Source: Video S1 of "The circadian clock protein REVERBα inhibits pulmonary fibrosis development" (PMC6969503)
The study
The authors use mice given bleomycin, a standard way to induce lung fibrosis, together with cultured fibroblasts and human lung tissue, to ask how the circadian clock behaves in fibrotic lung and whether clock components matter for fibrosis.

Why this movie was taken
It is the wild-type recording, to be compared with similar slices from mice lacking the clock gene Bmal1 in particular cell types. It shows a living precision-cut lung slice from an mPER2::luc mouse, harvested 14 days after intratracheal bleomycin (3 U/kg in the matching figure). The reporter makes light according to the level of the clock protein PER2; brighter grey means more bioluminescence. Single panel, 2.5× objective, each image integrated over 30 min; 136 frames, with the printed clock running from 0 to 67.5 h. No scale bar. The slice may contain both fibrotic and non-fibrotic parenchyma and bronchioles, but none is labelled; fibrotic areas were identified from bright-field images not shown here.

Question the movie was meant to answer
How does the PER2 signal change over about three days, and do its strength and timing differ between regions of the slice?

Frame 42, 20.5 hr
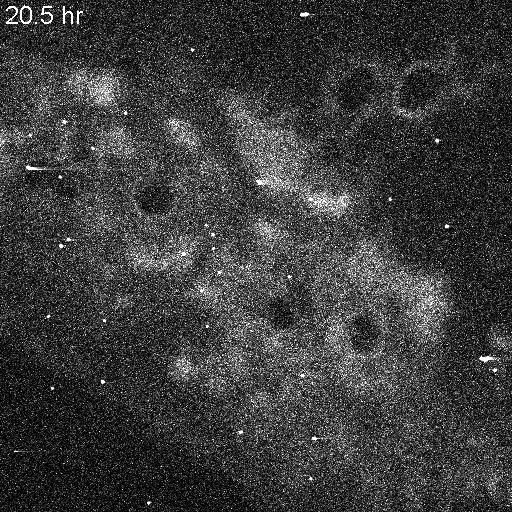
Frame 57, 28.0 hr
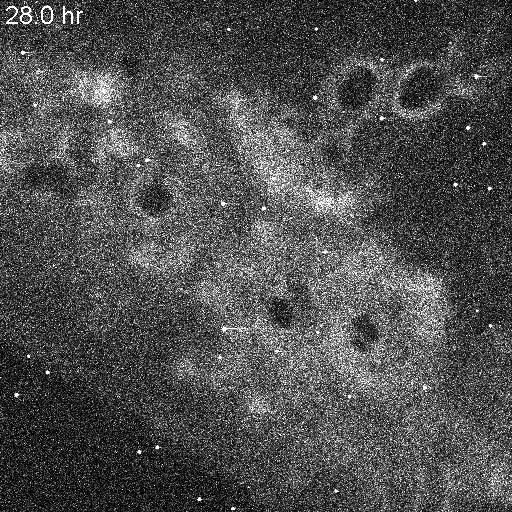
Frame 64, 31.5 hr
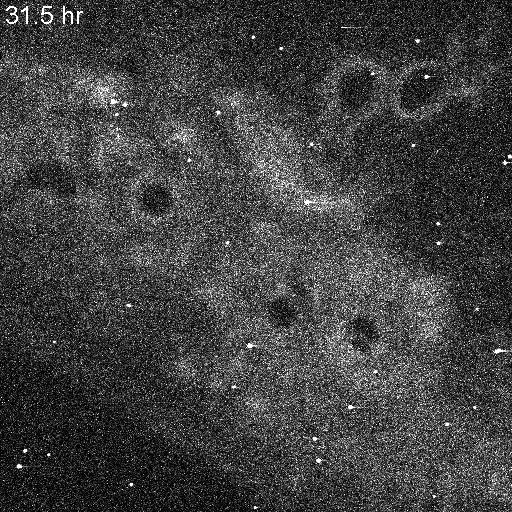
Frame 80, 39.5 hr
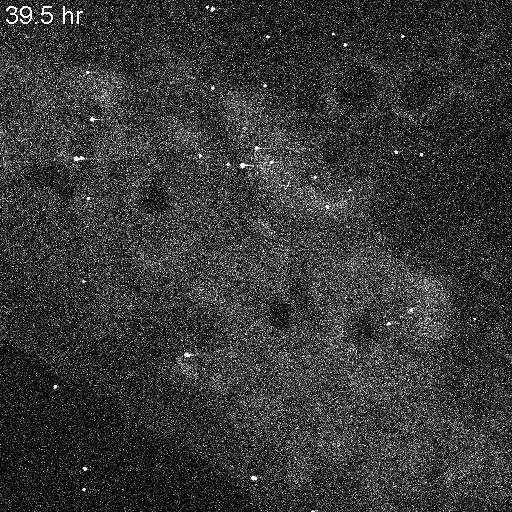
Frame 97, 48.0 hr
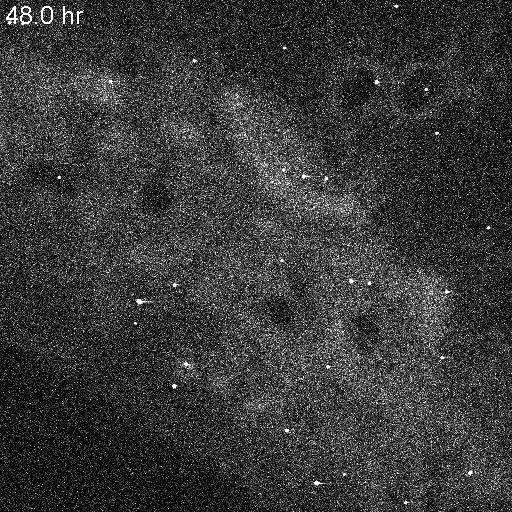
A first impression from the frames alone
Two dense regions may free-run at different periods, about 21–22 h and 25–26 h. In the block, the noted troughs (about 16, 37–38 and 58–60 h) and crests (about 24–24.5 and 46 h) are spaced about 21–22 h apart. In the wedge's body, troughs at about 15 and 40–41 h and crests at about 25–26 and 50–52 h are spaced about 25–26 h apart. Crest and trough spacings agree within each region, which looks more like a real period difference than one misplaced peak. Tissue clocks without a pacemaker are known to drift apart. A fibroblast- or myofibroblast-rich region with its own period would be a specific and new effect of remodelling, but this is inference because neither region is identified. The third cycle is shallow, and a falling baseline moves crests earlier and troughs later.

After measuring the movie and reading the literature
Neighbouring scarred lung patches keep different circadian time
In one slice of scarred mouse lung, two bright patches less than a millimetre apart ran daily PER2 rhythms of about 21.7 and 24.6 hours and shifted steadily past each other over three days, but one slice and two good cycles cannot show whether their cells truly run at different speeds.

A lung slice in a dish has no brain pacemaker to keep its cells in step. The question is whether two bright patches of one bleomycin-injured slice run at different speeds. What could not be tested comes first: there is no second wild-type slice, no cell marker and no single-cell resolution, so cause and generality are open.

The timing difference is in the pixels. After removing spikes and background glow, the block has troughs at 16, 38 and 60 h and crests at 25 and 46.5 h; the wedge's body has troughs at 15, about 40 and 66 h and crests at 25.5 and 51 h. The block starts an hour behind, draws level near 22.6 h and ends 6.5 h ahead, close to a straight line through 5 of 5 extrema. Fits give about 21.7 and 24.6 h, with the wedge longer in 20 of 20 model settings. Simulated equal-period pairs reached a 2.5 h gap in 18 of 1000 trials, and 9 of 1000 for mixtures. Background glow jumps at 28 h, but a phase step then fits worse, and the mismatch begins earlier.

Several results narrow the claim. The authors' 24-h moving average shrinks the gap to 2-2.5 h. Crest and trough spacing agree only moderately across tiles, r=0.43. The slice is a mosaic, mostly 21.5-25.3 h, and this pair was taken from near its ends; other bright patches, including the wedge's own foot, are intermediate. Phase spread across tiles grows to the second crest and then falls. Two same-period populations with different phase and damping fit nearly as well, and better by BIC in 3 of 6 settings for the wedge and 1 of 6 for the block. A cellular period difference is therefore about even odds.

A remodelling cause is unsupported. Both patches lie in the zone outlined as fibrotic. No matching dense pair was found in 0 of 2 knockout movies, although the Pdgfrb-Bmal1 slice shows a similar tile spread; its two airway clusters agree at 23.25 and 23.0 h.

The paper partly contains this: Fig. S1C plots widely scattered regional periods from this slice, while the text says the 24-h period was retained and stresses phase asynchrony. Cultured fibroblasts with periods of 22.5-27 h drifting past one another are known. What is left is a mapped, patch-scale case in one injured slice, and a caution that a first-peak phase map falls close to where these two patches cross.

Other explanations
Mixed populations of one cellular period but different phase and damping (about 40%). For: with a shared 23.2 h period, two oscillators match or lower the residual in nearly every fit. BIC favours the mixture in 1 of 6 settings for the block and 3 of 6 for the wedge; summed over both regions it favours separate single periods in 5 of 6, often by only 1-6 points. Against: some fits need huge cancelling amplitudes, and random mixtures gave a gap >=2.5 h in only 9 of 1000, though over a limited phase range and without selecting an extreme pair. Not excluded.

Phase jump in the block at the 28 h glow (about 5%). For: common period plus a block step of about -3 h has nearly the same residual (1.67 against 1.63). Against: BIC worse by 10-20, and the mismatch precedes 28 h.

Baseline, glow, saturation or detrending artefact (about 3%). For: early frames are saturated, the glow is real, and detrending changes the size of the gap. Against: it persists in 20 of 20 fits; a falling baseline moves crests earlier and troughs later, whereas the block has both earlier.

Drift or region boundary (about 2%). Against: <=0.6 px, and shifted regions agree.

Specific remodelling or myofibroblast period (about 8%, a subset of the local-period reading). For: the paper ties fibrotic amplitude to Pdgfrb-lineage cells. Against: both patches lie in the zone outlined as fibrotic, and no cell marker is available.

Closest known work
Nearest: PMC3315561 (opened in part). Single PER2::LUC fibroblasts in culture have periods of 22.5-27.0 h (24.93±0.87 h), and two cells change phase relationship because their periods differ. Same kind of drift; differs in being dispersed, uncoupled cells with no spatial structure. Left as new: a patch-scale spread mapped inside one fibrotic slice, with one pair followed through five extrema.
PMC6969503 (source, opened in part): same slice; plots scattered regional periods and phase asynchrony, but does not map period or follow drift.
PMC4961434 (opened in part): heart-ventricle explant regions, initially phase-clustered, with period spread compared against dispersed cells. Same regional approach; no fibrosis.
PMC5897718 (opened in part): lung epithelium and fibroblast clock strength respond oppositely to stiffness; the passages read concern strength, not regional period.
PMC5749732 (opened in part): single fibroblast periods under temperature cycles and the coupling debate; no fibrotic tissue.
PMC3967045, PMC9996598 (not opened; listed): clock and lung fibrosis; listed abstracts do not mention regional period imaging.

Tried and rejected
Rejected as sole cause: drift, boundary choice, smoothing width, glow, baseline form, early saturation, the 28 h event. Brightness: weak with crest interval (r=0.20), none with trough interval (r=0.005). Chance gap from equal periods: 18 of 1000 single and 9 of 1000 mixture pairs; these do not model after-the-fact selection of a pair. Not rejected: same-period mixture fitted to the real traces. Matching to histology by eye was abandoned: the section is deformed and unmarked for cell type. Ccsp-Bmal1-/- long periods discarded as fitting-limit values.

